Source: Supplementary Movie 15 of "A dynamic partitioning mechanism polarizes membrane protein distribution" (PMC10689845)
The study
The authors use live imaging, photoconversion, single-molecule tracking, optogenetics and simulation to ask how membrane proteins come to be distributed unevenly between "front" (Ras/PI3K/F-actin active) and "back" (resting) regions of the plasma membrane, mainly in Dictyostelium.

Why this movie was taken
It belongs to the photoconversion tracking assay. Electrofused giant Dictyostelium cells express a peripheral back-state protein fused to a photoconvertible tag: PTEN-KikGR or CynA-KikGR (the text cites Movies 15 and 16 together; PTEN is likely here, but this is not certain). A confocal microscope is focused on the substrate-attached surface. A 405 nm laser converts a chosen patch from green to red just ahead of a front-state region, which appears as a dark "shadow" in green. Left: presumably unconverted protein (green); right: presumably converted protein (magenta). One frame per 7 s; printed clock (mm:ss) -00:07 to 01:38, zero presumably being photoconversion. Scale bar 10 µm.

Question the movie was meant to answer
What happens to the converted molecules, in position and amount, as the membrane pattern changes over time?

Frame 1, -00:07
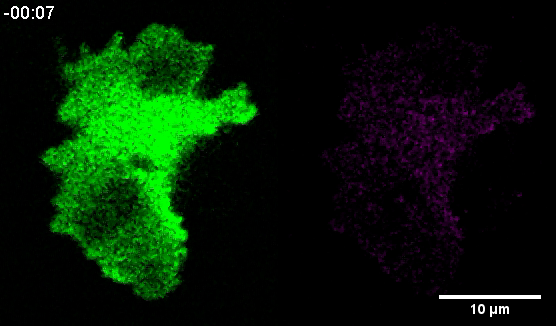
This is the substrate-attached membrane of a giant, electrofused Dictyostelium cell, carrying a peripheral back-state protein, probably PTEN, fused to KikGR. In such cells the membrane behaves as an excitable sheet: patches of Ras/PI3K activity and F-actin assembly ignite, spread and die out, while the resting membrane around them holds PTEN. PTEN converts PIP3 back to PIP2, so its loss from a patch helps the front state persist, and its return helps restore rest.

The experiment asks how a front clears this protein. Bound molecules could detach, mix through the cytosol and rebind elsewhere, or stay on the membrane and move sideways out of the advancing front. Converting a patch just ahead of a front labels one cohort: release should dilute it quickly across the cell, whereas lateral displacement should keep it local and largely conserved.

The membrane is already patterned. The protein is dense in the central region, its side arm and the concave flank, but depleted in a broad shadow inside one lobe and a smaller one in the opposite lobe. These are probably front regions, though membrane lifted from the glass would also look dim. The faint converted-channel signal follows the whole cell, so no cohort is marked yet, and it sets the baseline.

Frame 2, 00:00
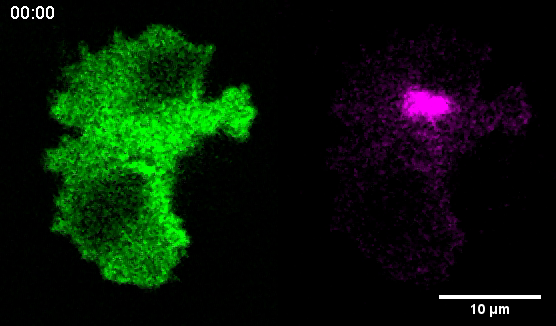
The protein now has a marked cohort on the resting membrane: the 405 nm pulse has converted molecules in a patch about 5 by 3.5 µm, where the dense central region meets the depleted lobe. If that lobe's shadow is a front, these molecules lie directly in its path. The unconverted pool has roughly halved there, as conversion predicts, but it is also dimmer across the rest of the cell, so bleaching or another effect of illumination probably adds to the loss.

The cohort is still compact, with a soft fringe roughly a micrometre wide. Early lateral diffusion could produce that fringe, but so could spread of the laser light. Elsewhere the converted signal stays near baseline. That says little yet about release: single PTEN molecules stay bound for only a few seconds on average in other Dictyostelium work (PMC6203803), but this is the first image after the pulse. Both broad shadows persist, so the pulse has not erased the front–back pattern, and this frame becomes the starting point for tracking.

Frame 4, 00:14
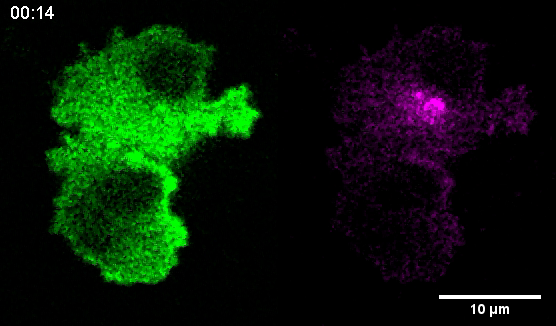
The marked protein is spreading fast, probably by more than one route. Over 14 s the intense patch has shrunk to a core about 3.5 µm across, brightest beside the upper shadow, inside a graded halo that runs mostly through the dense central region. Unconverted protein has partly refilled the patch, so exchange runs both ways. A halo centred on the source fits lateral diffusion, or release followed by rebinding nearby.

The converted signal has also risen far away: in the side arm, about 9 µm from the patch, it is up by nearly half, and along the far margin of the central region by more than half. Membrane diffusion slow enough to leave such a tight core would hardly reach there in 14 s, so this points to exchange through the cytosol, or to a fast-moving fraction. Slow single-molecule diffusion and a bound lifetime near 5 s for most PTEN in other work (PMC6203803) would favour the cytosolic route, if this is PTEN.

The halo stays weak inside both shadows, so converted molecules obey the same front–back boundary. The lower shadow has grown from about 40 to 55 µm², widening toward the concave flank, where the protein now forms a narrower, brighter rim. Crowding ahead of the front could do this, as could loss behind it or edge folding.

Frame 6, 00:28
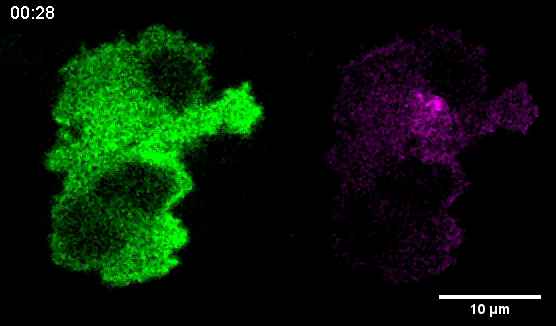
The lower lobe's front is reorganising into two active zones, each probably pushing the cell edge outward. A band of partly recovered protein now separates the depleted area: one shadow presses on the central region and concave flank, the other reaches the outer margin. Beside the first, the flank has bulged outward by about 1 µm; beside the second, the margin has also spread. Actin-driven protrusion would do this, strengthening the case for real fronts and making retraction a poor explanation for the bright rim. Protein is now densest in the wedge above the first shadow, which fits displacement, though local rebinding is possible.

The marked cohort keeps diluting. Its core has shrunk to about 2 µm without moving, while its halo reaches from the source toward the lower lobe and fades sharply at that front. At the same time the converted signal has levelled off in the side arm and is still climbing at more distant margins. A streak from the source suggests some movement along the membrane; the rise in distant regions suggests exchange through the cytosol as well. Both routes would respect the pattern if molecules bind only resting membrane, so exclusion from the shadows does not tell them apart.

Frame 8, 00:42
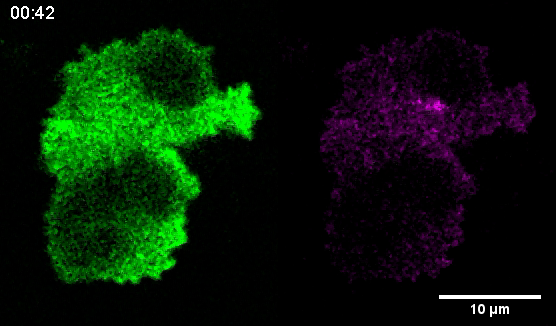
The fronts are redrawing their boundaries, and the marked protein is thinning out across the resting membrane between them. In the lower lobe the two depleted zones have largely merged. The band between them has faded, so it was not a lasting recovery. The joined zone has grown from about 66 to 82 µm²: it has advanced toward the central region and also outward with the flank, which has bulged by nearly another micrometre while its protein rim stays about 3 µm wide.

The upper front has extended slightly toward the base of the side arm. The marked core beside it has dimmed further, but its brightest point has hardly moved, so it is fading in place rather than being pushed ahead of the front. A band of converted protein runs from the source down the flank rim, as expected if resting membrane is a corridor for diffusion, although local rebinding could contribute.

Taken over the whole membrane, about half of the marked molecules now lie more than 5 µm from the source. Slow lateral diffusion alone would move fewer that far; exchange through the cytosol explains the excess, although a second, fast-moving membrane fraction could too.

The opposite edge of the central region has spread by about 1.4 µm while still rich in protein, so outward movement alone does not identify a front.

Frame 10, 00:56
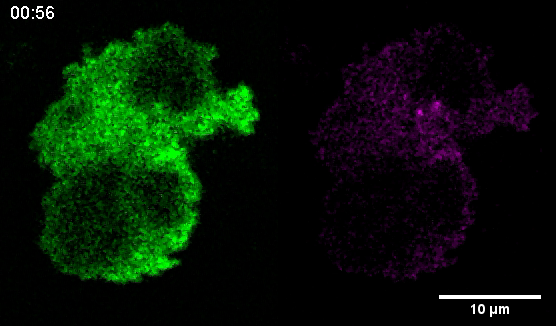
The lower front holds most of its lobe and confines resting membrane mainly to the margins. The notch in the lobe's right flank has filled by about 1 µm and the outline has rounded, as expected if actin assembly pushes outward, while the protein persists as a continuous rim with a dense pocket at the neck to the central region. The depleted zone itself has hardly grown, and a faint band of protein is reappearing within it, so part of this front may be starting to relax.

The marked cohort's core has broken into two weak spots. Converted protein is enriched in the pocket, some 5 µm away, beyond what the unconverted pool there would predict, and this fits lateral movement from the nearby source along resting membrane. Converted protein has also risen throughout the rest of the resting membrane, which fits release and rebinding.

Both pools have dimmed together since 00:42, in fronts and resting membrane alike, after staying nearly steady until then. That is unlike steady bleaching; a change of focus or illumination is more likely, and it prevents a direct count of retained molecules.

The opposite edge of the central region has spread another 1 µm and lost its dense patch, and a small depleted spot now persists nearby. That edge may be igniting a new front, although spreading could simply dilute the protein.

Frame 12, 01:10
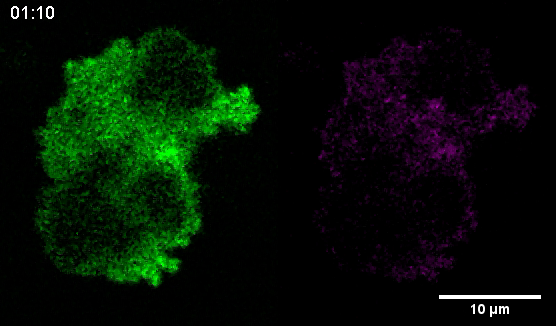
The fronts are squeezing the remaining back-state membrane into a narrower bridge. The lower depleted zone has pushed about 2 µm up into the central region on the side away from the pocket, and the upper one now reaches most of its lobe's outer margin. Within the lower lobe, the faint band of protein running down from the pocket has strengthened to about half the resting level, so part of the front is relaxing even as another part advances.

The marked cohort has been reduced to one small stationary spot at the conversion site, which stood out at 01:03 and is weaker now, plus a diffuse cluster across the bridge that is densest in the pocket. More than half of its remaining molecules now lie over 5 µm from the source, in the arm, opposite shoulder and flank, so the cohort is no longer local. Both fronts stay nearly empty. A local excess on top of a cell-wide rise fits some lateral spread combined with release and selective rebinding, and overall dimming still prevents a count.

The opposite edge of the central region has retracted by just under 1 µm. The small depleted spot there has not grown, so the new front I suspected has not developed.

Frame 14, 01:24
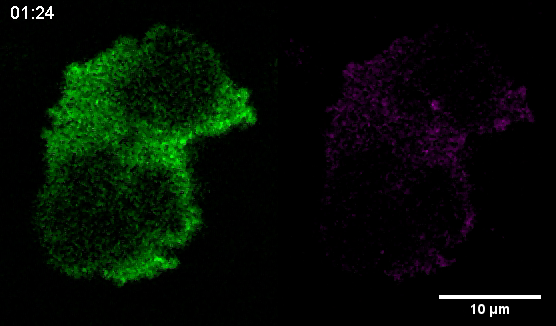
The upper front is now sweeping over the site where the cohort was marked and is taking over the base of the side arm. Its depleted zone has grown from about 42 to 60 µm², spreading in both directions while the notch beside the arm has filled by about 2 µm, as actin-driven protrusion would do. The arm's resting membrane is left as a strip roughly 1 µm wide along its far margin. The lower front has also recovered: the faint band below the pocket has largely faded, so any relaxation was brief, and depletion has climbed along the opposite margin. The small depleted spot near the opposite edge has refilled, so it was a transient.

As the front passes, converted and unconverted protein disappear from the swept area together. The marked molecules now mirror the unconverted pool in the bridge, opposite shoulder, flank rim and arm strip. There is no pile-up of marked protein ahead of the advancing front; the bridge has lost its earlier local excess over the unconverted pool. That is weaker support for a cohort pushed sideways than for release and rebinding on whatever membrane remains at rest, although continued spreading would also flatten the difference. One small spot persists at the conversion site inside the front, in both channels, perhaps an immobile aggregate, a vesicle or a patch that still holds the protein.

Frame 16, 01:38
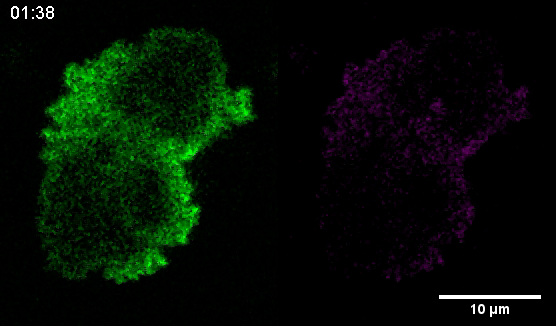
The fronts are thinning the protein's last broad refuge while yielding ground elsewhere. In the central bridge, the unconverted pool has thinned steadily as the two depleted zones close in, leaving dense protein at the opposite shoulder, the pocket and flank, and the side arm. Along the flank, the lower front has withdrawn: the protein rim has widened by roughly 1 µm and brightened with almost no edge retraction, so resting membrane has expanded inward there. The pocket has also pushed outward by about 1 µm, straightening the arm's margin while keeping its protein.

The marked molecules follow this map, lining the pocket, arm strip, flank and opposite shoulder while both fronts stay nearly empty. Apart from the small spot at the conversion site, little excess near the source remains: less than a third of the cohort's remaining signal lies within 5 µm of it. The spot has stayed within about half a micrometre of the same place throughout, so a slow or immobile structure remains plausible. After 98 s the cohort has become part of the cell's common pool. Release and selective rebinding explain that readily, lateral spread probably adds to it, and this frame cannot give their shares. The cohort has also lost about half its signal relative to the unconverted pool, through departure from this surface or bleaching of the converted form.

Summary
This giant Dictyostelium cell keeps a back-state protein, probably PTEN, on resting membrane and off front-like regions, and the boundary between them keeps moving. Before conversion (-00:07) the protein filled the central region, side arm and flank, and was depleted in two shadows. The pulse at 00:00 marked a patch beside the upper shadow. By 00:14 the patch had shrunk inside a halo, unconverted protein had partly refilled it, and converted signal had risen in the side arm and far margins. The lower front split at 00:28 and largely merged by 00:42; a band of protein re-formed within it, strongest around 01:10, and had largely faded by 01:24. The upper front grew toward the side arm, then swept over the conversion site by 01:24. By 01:38 the fronts had thinned the central bridge, while resting membrane had widened again along the flank. The marked protein ended up spread through this rearranging territory. Without a front marker such as PIP3 or F-actin, the shadows are inferred to be fronts.

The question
The converted molecules do not stay together. They leave the patch, appear across resting membrane many micrometres away and remain sparse inside fronts. About half lie more than 5 µm from the source by 00:42, and more than two thirds by 01:38, when they mirror the unconverted pool. The early rise in the side arm at 00:14, 9 µm away, is hard to explain by slow lateral diffusion. The streak toward the pocket between 00:28 and 01:10 suggests that some molecules do move along the membrane. In the same study's movie of lipid-anchored PKBR1, converted molecules instead stay as a bright local cohort that is moved along the membrane, with no comparable loss. Release into the cytosol with rebinding on resting membrane is therefore the better explanation here, and it agrees with a mean bound lifetime near 5 s for PTEN in other work (PMC6203803). It is not proven: a fast-diffusing membrane fraction could reproduce the spread seen up to 00:42. Amount: the marked signal holds roughly steady until 00:28, then falls, and relative to the unconverted pool it halves by the end. Both pools also dim together after 00:42, so an absolute count is not possible. Overall: dispersal and front exclusion are clear, the route is only partly answered.

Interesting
First, the pocket at the neck and the side arm stay rich in protein while fronts press nearby (00:56 to 01:38). Concave geometry may shelter resting membrane, or the protein may simply be trapped between fronts. Confidence is low; cells confined on patterned shapes would test it.

Second, the protein boundary can move without the edge, and the edge without the boundary. At 01:38 the flank rim widened by about 1 µm with almost no retraction, and at 00:42 a protein-rich margin spread. Signalling state and protrusion may be only loosely coupled, or adhesion may hold the edge. The observation is fairly secure, the cause is not; imaging PIP3, F-actin and adhesions together would help.

Third, a small marked spot stays at the conversion site from 00:14 to the end, even after the front has passed over it (01:24 to 01:38), and unconverted protein is also locally raised there. It could be an immobile fraction, a vesicle or a small island of resting membrane. Confidence is low; single-molecule tracking, a membrane or endosome marker and repeat conversions would separate these.

